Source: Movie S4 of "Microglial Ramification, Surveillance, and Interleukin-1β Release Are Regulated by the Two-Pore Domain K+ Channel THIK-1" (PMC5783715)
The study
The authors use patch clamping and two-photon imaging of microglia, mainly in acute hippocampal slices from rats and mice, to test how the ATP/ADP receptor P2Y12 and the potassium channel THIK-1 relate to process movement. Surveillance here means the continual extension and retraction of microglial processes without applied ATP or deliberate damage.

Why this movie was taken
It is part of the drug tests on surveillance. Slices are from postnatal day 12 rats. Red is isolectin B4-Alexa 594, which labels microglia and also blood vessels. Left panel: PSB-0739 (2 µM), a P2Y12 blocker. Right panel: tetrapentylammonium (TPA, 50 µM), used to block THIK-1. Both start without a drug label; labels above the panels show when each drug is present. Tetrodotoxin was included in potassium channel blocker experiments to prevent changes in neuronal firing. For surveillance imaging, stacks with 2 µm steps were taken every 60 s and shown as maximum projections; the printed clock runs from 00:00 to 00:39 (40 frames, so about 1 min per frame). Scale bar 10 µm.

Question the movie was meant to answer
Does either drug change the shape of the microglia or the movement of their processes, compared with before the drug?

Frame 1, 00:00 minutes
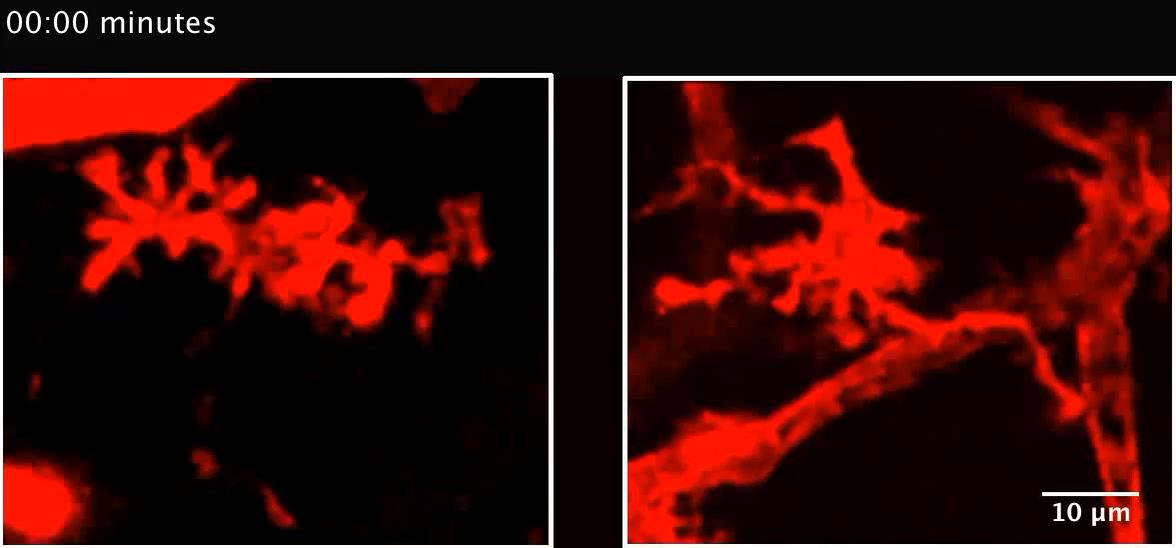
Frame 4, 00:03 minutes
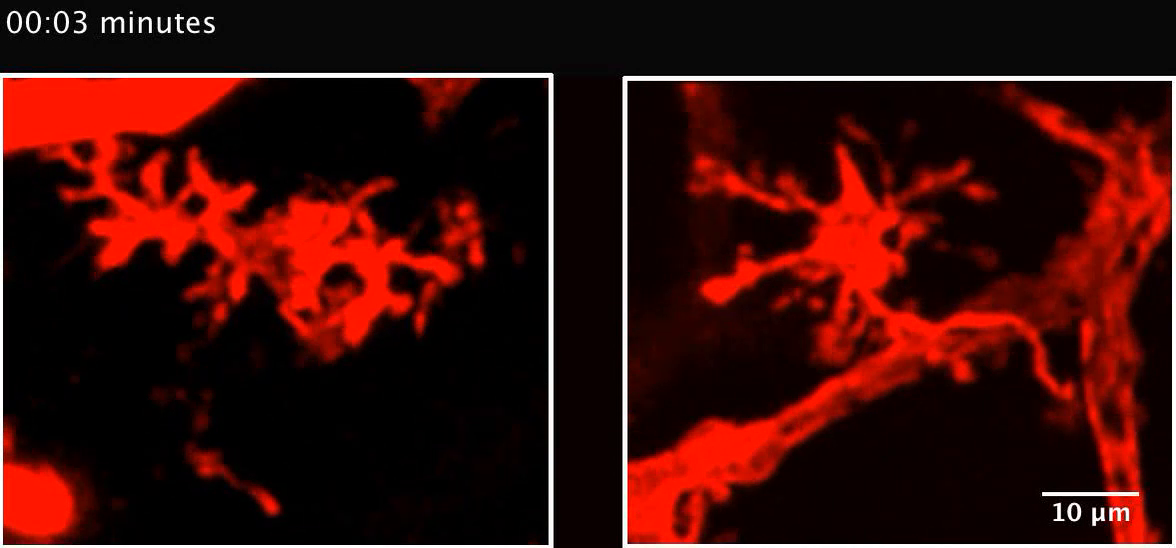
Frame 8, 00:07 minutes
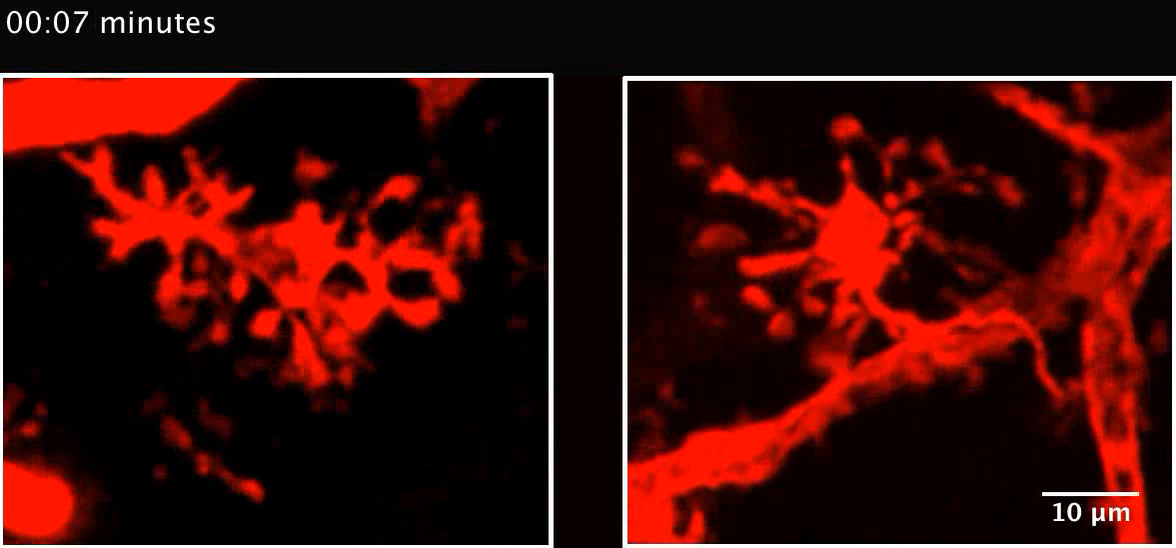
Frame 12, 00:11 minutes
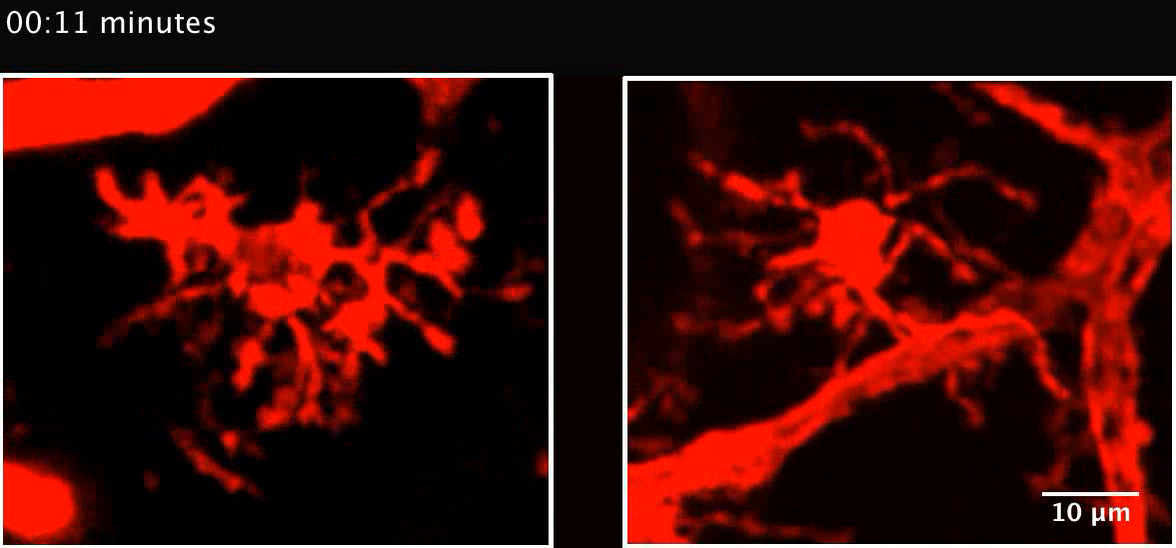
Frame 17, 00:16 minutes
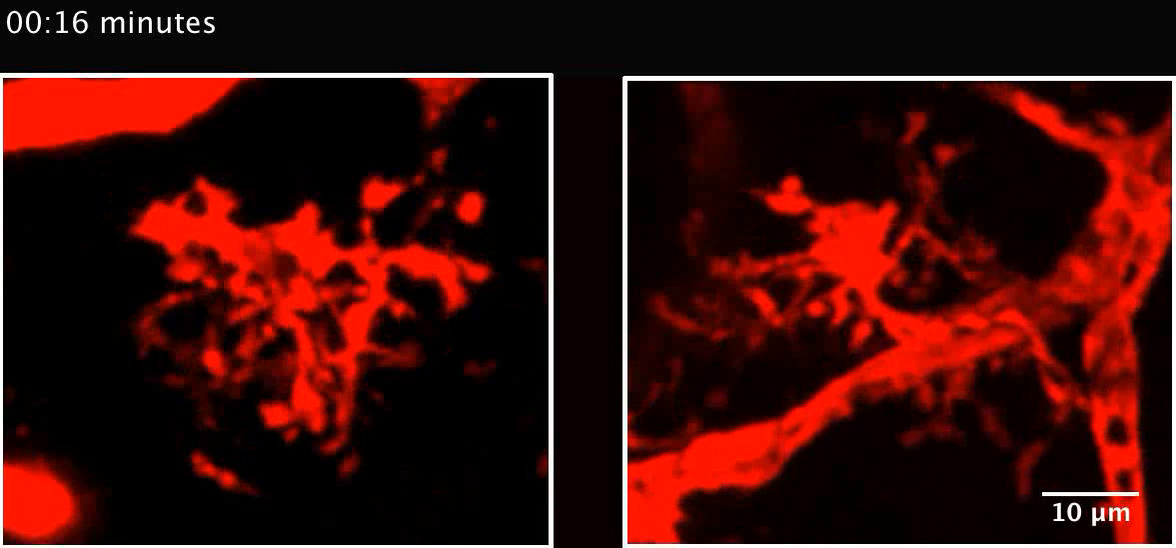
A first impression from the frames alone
Microglial branches keep encircling the same unlabelled spot for the whole movie while everything around it remodels. Seen: a dark gap bounded by branches stays at nearly the same tissue position from 00:00 to 00:39, through the territory shift and the drug switch. It starts small and irregular and becomes an almost round hole, roughly 5-6 µm across, by about 00:31-00:37. Around 00:25-00:28 a labelled spot sits inside the ring, and it is gone by about 00:31. Known: microglia in young hippocampus contact neuronal somata and dendrites and engulf dying cells. Inference: the branches may surround a fixed object such as a dendrite, small soma or dying cell, so the cell would keep one target while sampling elsewhere. The inner spot may be a probe passing above or below. Persistence through P2Y12 block would mean holding the target does not need that receptor. A projection cannot show whether the ring is closed in 3D.

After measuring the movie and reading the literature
Microglial branches frame one dark gap throughout
In one filmed brain immune cell, an unlabelled gap finally about 4-5 micrometres wide stays framed by its inner branches for 39 minutes while its outer branches remodel, but nothing shows that the cell is holding an object there, and a space between long-lasting trunk branches explains it most simply.

What cannot be tested comes first. There is no marker for an object, no depth information and only one cell in the P2Y12 blocker, so the idea of a held target, and of holding it without P2Y12, has no direct test here.

The gap itself is real: one gap, in one of one cell. An unlabelled space beside the cell body stays framed by branches in all 40 frames at two of three thresholds, against 24 frames for the next gap at threshold 100. At the lowest threshold it loses that lead, because dim label fills it early: its best run is then 20 frames, behind 27 for another gap. A neighbouring gap is almost as persistent over the first 20 frames (19 of 20). The tissue is still, while the cell changes greatly: first and last masks overlap by 0.36. The largest dark circle widens from about 2 to 4.2 µm, but at a high threshold only from about 3-4 to about 5 µm, so part of the growth is label clearing from inside. The inner spot at about frames 24-31 is also there.

What keeps the gap in place is inferred. Around it, 86% of directions meet a pixel labelled in at least 90% of frames. Its walls are the soma edge and a thick inner branch that never retracts, and fixed walls make a fixed gap. Two further enclosed gaps form later in this cell. By a permissive scan, three of three cells without the blocker also have long-lived framed gaps, but by eye none is a round fixed ring, and the rat example is an open notch. The link between permanent walls and gap lifetime is weak once this gap is left out. The late roundness and steady width still fit an object such as a dendrite or small cell body. A dying cell is possible in duration, but the gap opens rather than closes. Overlap of branches at different depths is also possible, because the movie is a maximum projection of 2 µm steps.

The frames either side of the drug label jump in both panels, so even persistence across the switch spans a discontinuity.

Fig. 3E of the source shows what appears to be the same cell, rotated, with the ring visible; the passages read do not discuss it. Wrapping, convergence, envelopment and phagocytic pouches are published with targets identified. What remains new is the 39-minute persistence of one gap, of ordinary likely cause.

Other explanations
(a) Branches round a fixed, unlabelled living structure such as a dendrite or small soma: about 20%. For: fixed place, late roundness. Against: no marker; a dot and bars cross the gap in frames 17-20 and 24-31, although these may lie at another depth.
(b) Phagocytic pouch round a dying cell: about 7%. For: size plausible; average clearance 1.2-1.5 h, so 39 min does not exclude it. Against: the gap opens and clears, with no closing, shrinking or move to the soma; no nuclear marker.
(c) Branches at different depths overlapping only in the projection, as the sole cause: about 10%. 2 µm steps, 21-31 slices, maximum projection; 3D closure cannot be tested.
(d) Other: about 3%. Drift is excluded. Threshold choice matters to the ranking of this gap but the gap is visible by eye.
Independence from P2Y12: cannot be tested with 1 cell, no washout or matched control, and a jump at frame 21 in both panels.

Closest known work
Nearest: PMC5783715 (source, opened): its Fig. 3E shows this ring in what appears to be the same cell, with stable inner branches and changing tips; it does not discuss the ring. What is left as new is only that this one gap persists over 39 min.
PMC4916329 (opened in passages): microglial processes wrap swollen axons in slices; neurons were labelled and strongly stimulated.
PMC5237828 (opened in passages): P2Y12-dependent convergence on dendrites after seizures or glutamate; here no convergence is seen.
PMC12782555 (opened in passages): reactive microglia envelop neuronal somata for minutes to hours in prion-infected slices, and the authors suggest a P2Y12-independent mode; different disease and cell state.
PMC4881984 (opened in passages): hippocampal microglia enclose apoptotic cells in 3D pouches, average clearance 1.2-1.5 h; there 3D closure and target were shown.
Somatic purinergic junctions (Cserép 2020): only seen as cited in PMC12782555. Steady main branches with mobile tips is stated as established knowledge; I opened no paper dedicated to it.

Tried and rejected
Connected-component hole tracking broke when the gap leaked or was crossed by label; replaced by a tolerant framed-gap scan and an inscribed circle. The scan is permissive: it scores vessel-bounded spaces in the TPA panel (up to 40/40) and an open notch in mmc2, so its counts are not counts of rings. Before TPA, framed gaps in that panel that are not clearly vessel-bounded reach runs of 14 of 20 at best. Degraded to 0.4 µm pixels, this gap is recovered in 39/40 frames at threshold 100, but at 80 the longest run in the panel is 26 frames, elsewhere, so the other, coarser movies are only loosely comparable. The permanent-wall correlation uses overlapping positions; its p value was not used. Needed but not run: a randomised-branch null. Needed but impossible with these files: z stacks, neuronal, nuclear or apoptotic markers, more PSB-0739 cells.

